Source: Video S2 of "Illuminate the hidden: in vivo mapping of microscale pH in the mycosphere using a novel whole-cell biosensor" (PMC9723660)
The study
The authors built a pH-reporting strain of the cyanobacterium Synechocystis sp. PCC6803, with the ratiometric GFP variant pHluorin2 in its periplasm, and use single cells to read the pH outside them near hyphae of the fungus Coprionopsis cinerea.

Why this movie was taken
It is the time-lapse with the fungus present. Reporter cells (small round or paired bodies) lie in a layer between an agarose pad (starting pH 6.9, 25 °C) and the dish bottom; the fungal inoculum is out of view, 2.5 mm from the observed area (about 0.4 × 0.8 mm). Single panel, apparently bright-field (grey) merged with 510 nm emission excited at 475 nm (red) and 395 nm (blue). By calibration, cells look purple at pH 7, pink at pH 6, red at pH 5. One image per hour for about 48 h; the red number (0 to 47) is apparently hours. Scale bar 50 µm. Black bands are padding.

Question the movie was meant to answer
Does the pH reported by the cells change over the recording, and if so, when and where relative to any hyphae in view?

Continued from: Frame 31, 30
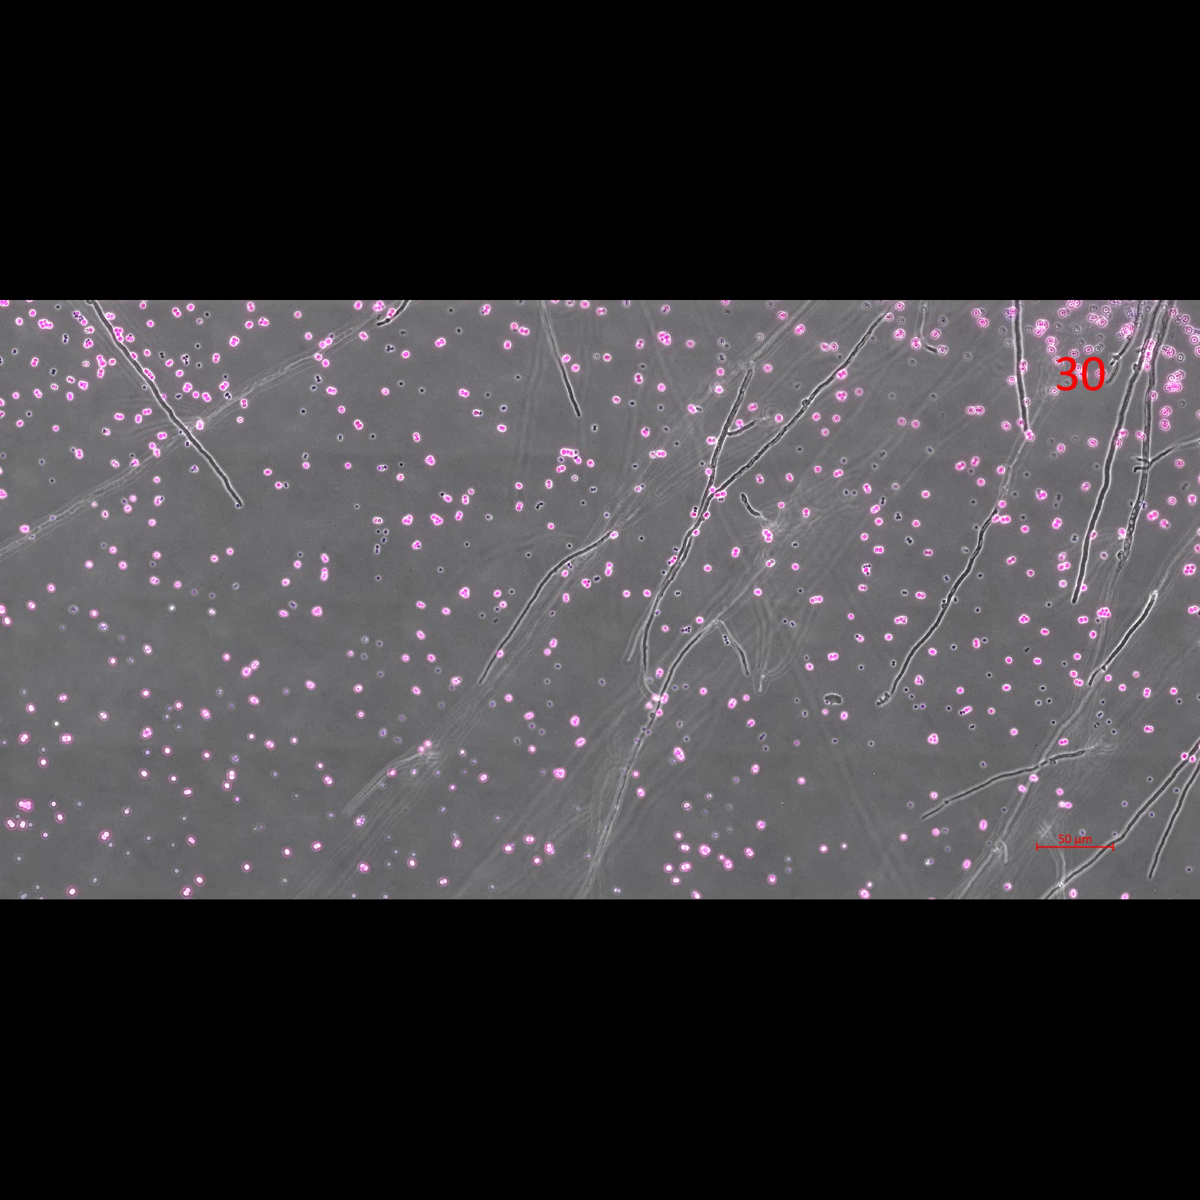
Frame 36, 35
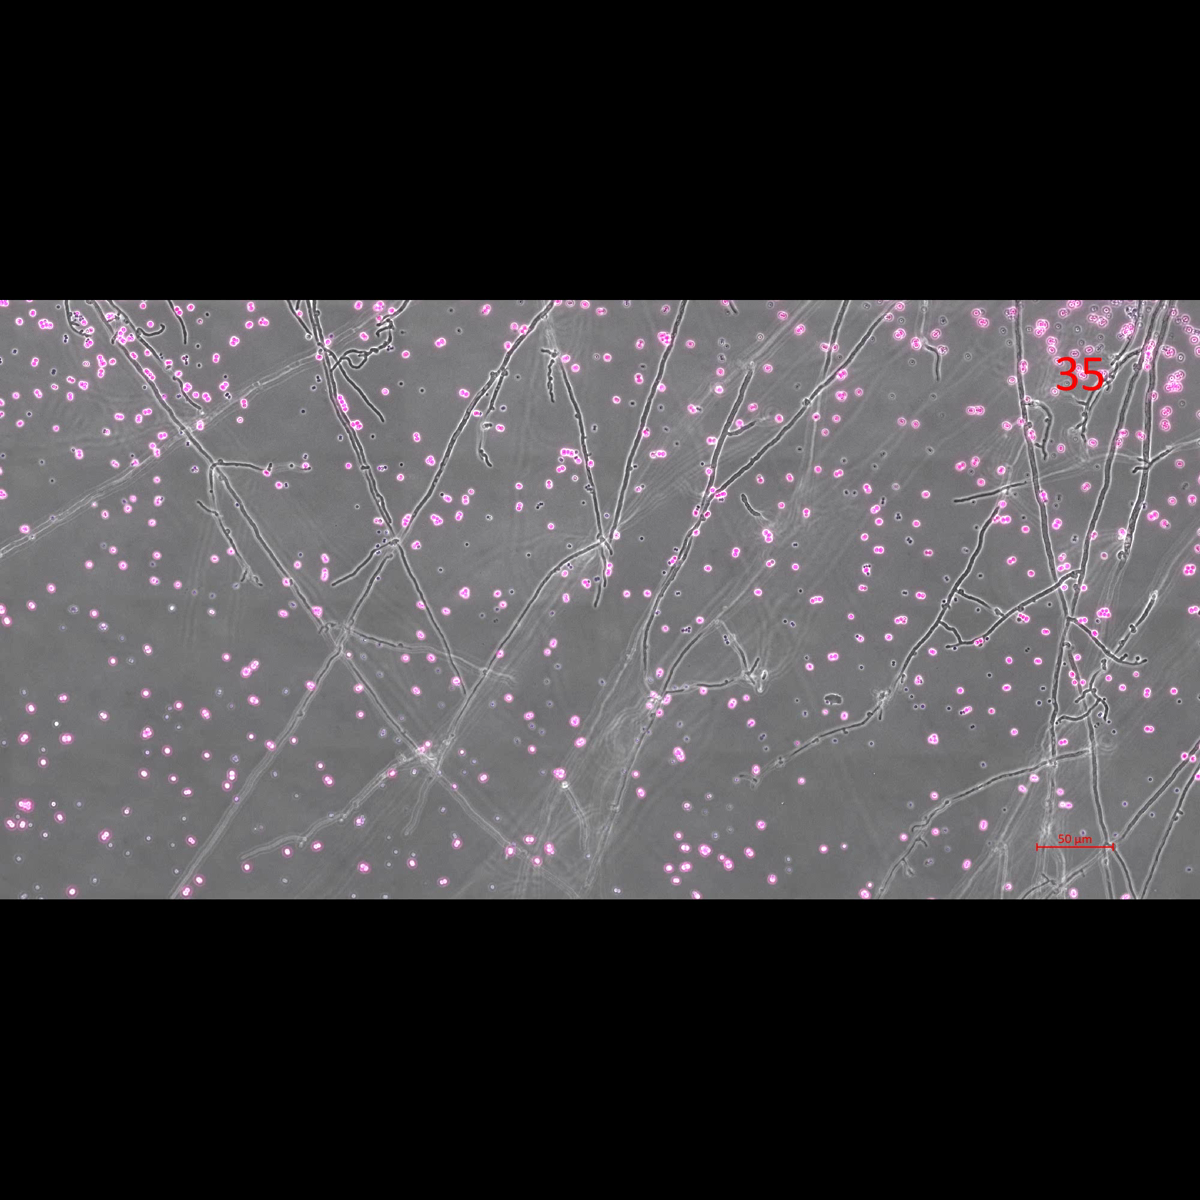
*Coprinopsis* is now knitting a branched network through the cell layer. The hypha at upper left and a newcomer from the upper edge each advance roughly 100 µm per hour, about 1.5 to 2 µm per minute, slower than the first explorers. They cross without turning away, the newcomer meeting the other by hour 33. Behind the tips, side branches sprout from hour 32, several near crossings, and short contorted ones form at the top and right. Branching fills space and multiplies the absorbing surface. Some crossings may be fusions that let the colony share cytoplasm, but overlap at different depths looks the same here.

The bright reporters still move toward 475 nm excitation, but at about half the pace of the previous interval, their ratio going from about 1.4 to 1.5. So the layer is still acidifying while hyphal surface multiplies, only more slowly; buffering or loss by diffusion may be catching up. Cells touching sharply focused hyphae match cells tens of micrometres away, and those newly reached shift no more than the rest, so no local acid halo is visible. Nearly all cyanobacteria keep their places, even where hyphae press alongside them.

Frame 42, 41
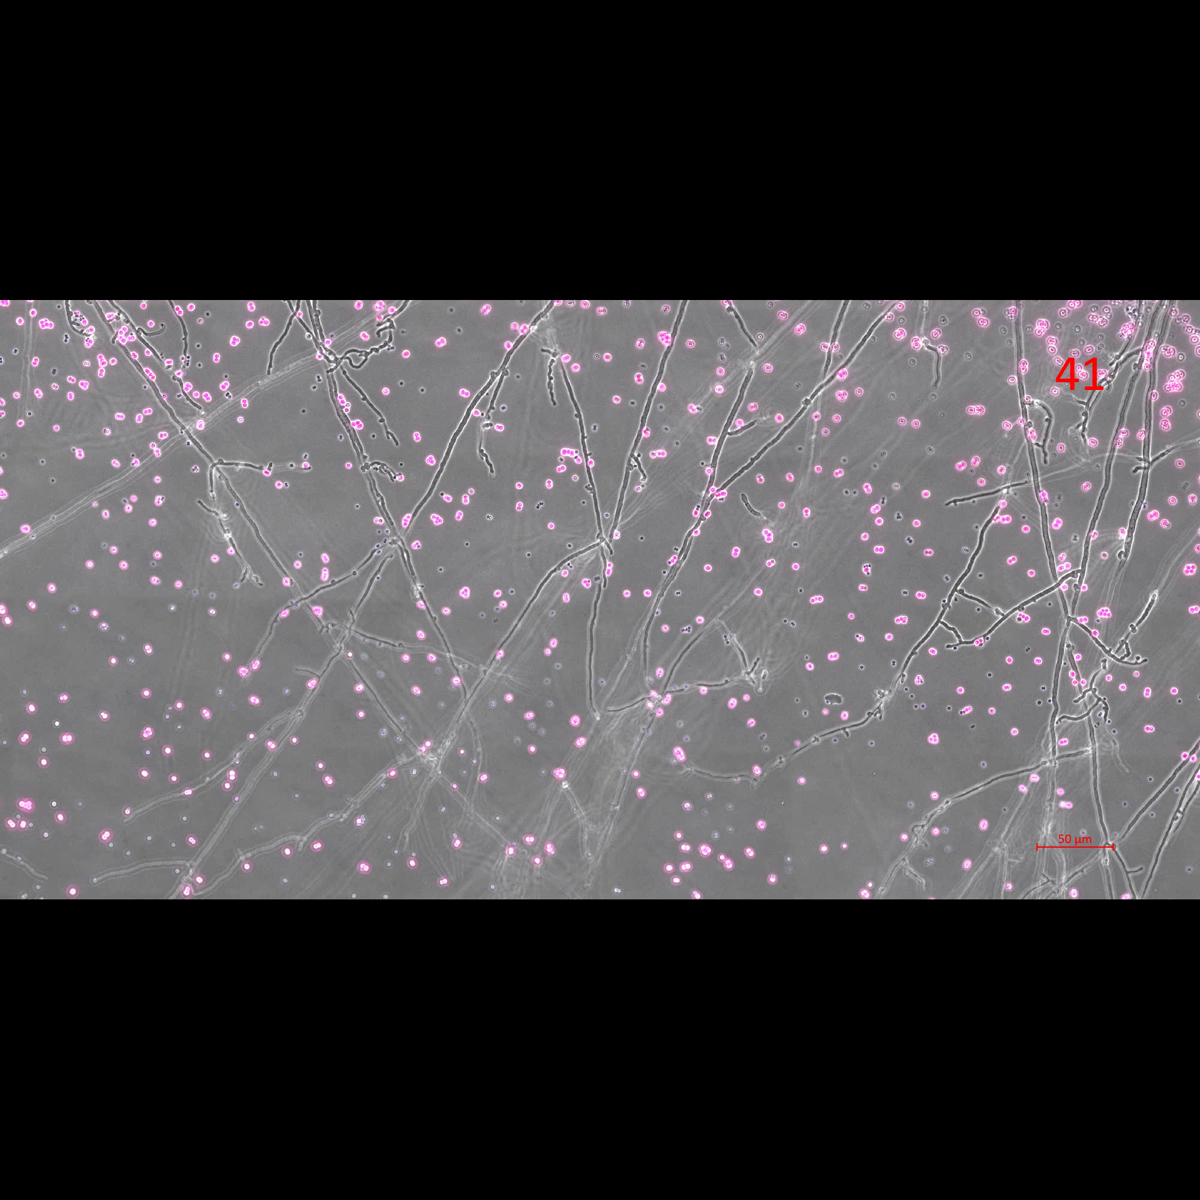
*Coprinopsis* makes its last advances in this field and then stops. Growth is still brisk at first: a central hypha extends about 70 µm in the hour to 36, the branch at the left crossing lengthens and bends downward, and two others push into the sparsely colonized lower left. One of these advances about 40, 33, 19 and 8 µm in successive hours to 40, a tip running down rather than being cut off. On the right, a short, blurred branch near the contorted ones grows by hour 39 and then stalls. By hours 39 to 40 almost nothing new appears anywhere. Probably the colony margin has moved past this field and resources go to distant tips, though local depletion of nutrients or oxygen, or the acid itself, would look similar.

The bright reporters still creep toward 475 nm excitation, their ratio reaching about 1.6, so the pH is falling slowly rather than holding. Cells reached by the newer hyphae do not stand out from their neighbours. Acid input evidently still slightly exceeds buffering and loss while the hyphae come to rest, although equilibration with a more acidic pad would do the same. The faded cells do not recover, and the cyanobacteria mostly stay in place.

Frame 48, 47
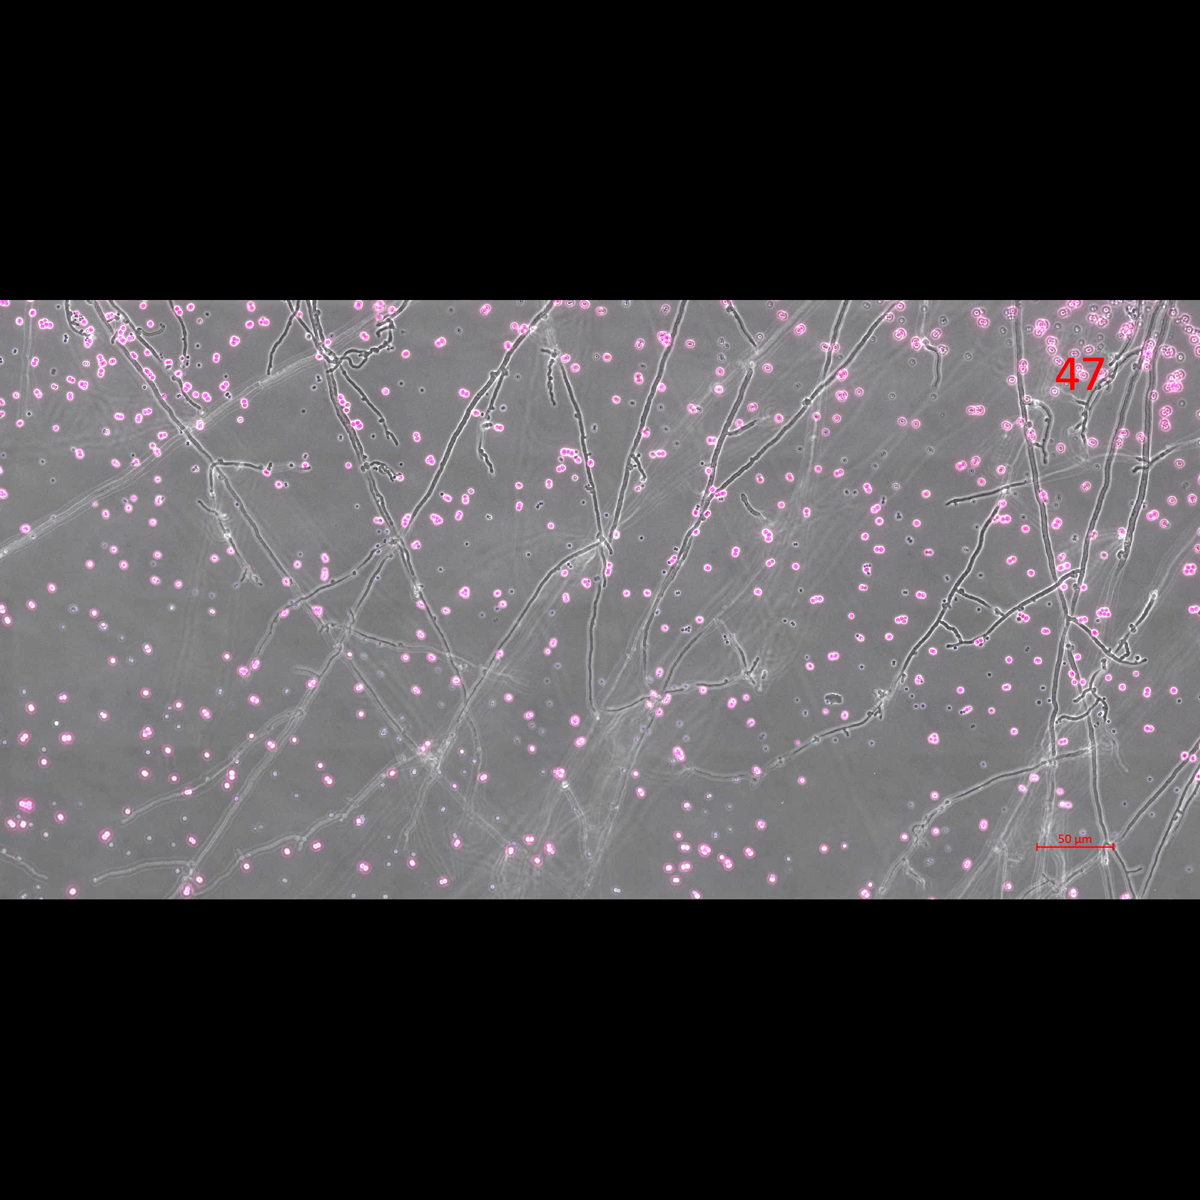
*Coprinopsis* has stopped growing within this field. Main hyphae, the lower-left branches and the contorted side branches on the right keep the same tips and crossings from hour 41 to 47, so the standstill reached around hour 40 is lasting. The hyphae show no obvious collapse; they may now serve mainly as conduits to growth elsewhere, or lack of nutrients or oxygen may have halted them. Bright-field images cannot show whether cytoplasm still flows.

The bright reporters have nearly levelled off. Their 475:395 ratio, about 1.6, hardly rises now, beside hyphae as far from them. The pH has neither recovered nor fallen much further, so acid input is about balanced by loss, or both are small; the sensor may also be nearing the acid end of its range. About two cells in five remain faded.

Over the recording, the cells report a field-wide acidification that begins well before hyphae arrive, is fastest after the first hours as they colonize the layer, slows after hour 30 and nearly ends after hour 41, without visible halos. The companion recording without hyphae shifts only in its first 10 hours or so and then stays flat. That makes diffusible fungal acid the likely cause of what follows, although one field of each kind cannot exclude a difference between dishes.

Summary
*Synechocystis* cells act as fixed pH probes: periplasmic pHluorin2 shifts its excitation from 395 toward 475 nm as protons bind, so each bright cell reports the acidity just outside it. At hour 0 nearly all cells gave the mixed signal of near-neutral pH, with a displayed 475:395 ratio near 0.6. The ratio rose quickly for a few hours, then steadily to about 0.9 at hour 12 and 1.2 at hour 24, all before or at hyphal arrival. Between about hours 15 and 24 some 40% of the cells faded, while the rest brightened.

*Coprinopsis* arrived between hours 23 and 24 as two straight leading hyphae, extending by tip growth at about 2 to 4 µm per minute. From hour 27 hyphae appeared in the cell layer, and from about hour 29 side branches filled the space behind the leaders. By hour 35 a branched network crossed most of the field. Growth ran down and stopped around hours 39 to 40. The bright reporters rose faster during colonization, to 1.4 at hour 30, then more slowly to about 1.5 at hour 35 and 1.6 at hour 41, after which they nearly levelled off. Almost all cells stayed in place throughout.

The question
Yes, the reported pH falls, from about 7 to probably between 6 and 5. The displayed colours do not give a calibrated value. The fall is gradual and spread across the field: compare hours 0, 12 and 24 with hours 30 and 41. Hours 41 and 47 look almost alike. Cells touching sharply focused hyphae match distant ones, and cells newly reached do not shift more, so I see no local acid halo; bright, partly clipped cells and blurred hyphae in the lower left limit this test.

The companion recording without hyphae, presumably the fungus-free control, rises only for the first 10 hours or so and then stays flat. The early part of the drift therefore probably needs no fungus, while the long later fall, which starts at least 12 hours before hyphae arrive, is best explained by fungal acid diffusing ahead of the mycelium. The flat control argues against pad settling, respiratory CO2 and bleaching as main causes, provided illumination was the same. Other work fits: reporters attached to *C. cinerea* hyphae fell from pH 6.3 to 5.0 within hours, while fungus-free controls stayed at 7.2, and tips were the most acidic part (PMC9224906). Replicate fields and raw ratios would settle size and cause.

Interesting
1. The reporter population splits. About 40% of the cells lose most of their signal at both excitations, mainly in hours 18 to 24, beside neighbours that brighten. Fading is not clustered and mostly precedes hyphae; only about a tenth fade by the same measure without hyphae. Lobes of one cluster can differ, so local pH is not the reason. I am sure of the fading and fairly sure it is commoner with the fungus, but not of its cause: acid damage, sensor loss or batch differences could all produce it. Viability staining and acidified pads without fungus would test it.

2. The bright cyanobacteria seem to grow slowly without dispersing. Some round singles become two-lobed by about hour 24, and similar enlargement occurs without hyphae, but few if any daughters separate. Brightening exaggerates size, so confidence is moderate. Light or nutrient limitation is likely; adding either, with and without fungus, and tracking a membrane dye would separate growth from glare.

3. Some side branches, at the top and right, are short and contorted, and stall while straighter hyphae extend. They could be responding to confinement against the dish or to local depletion, or be specialized branches. The shapes are clear, but their function is a guess. Varying pad stiffness and nutrients, and imaging apical vesicles with a membrane dye, would help.

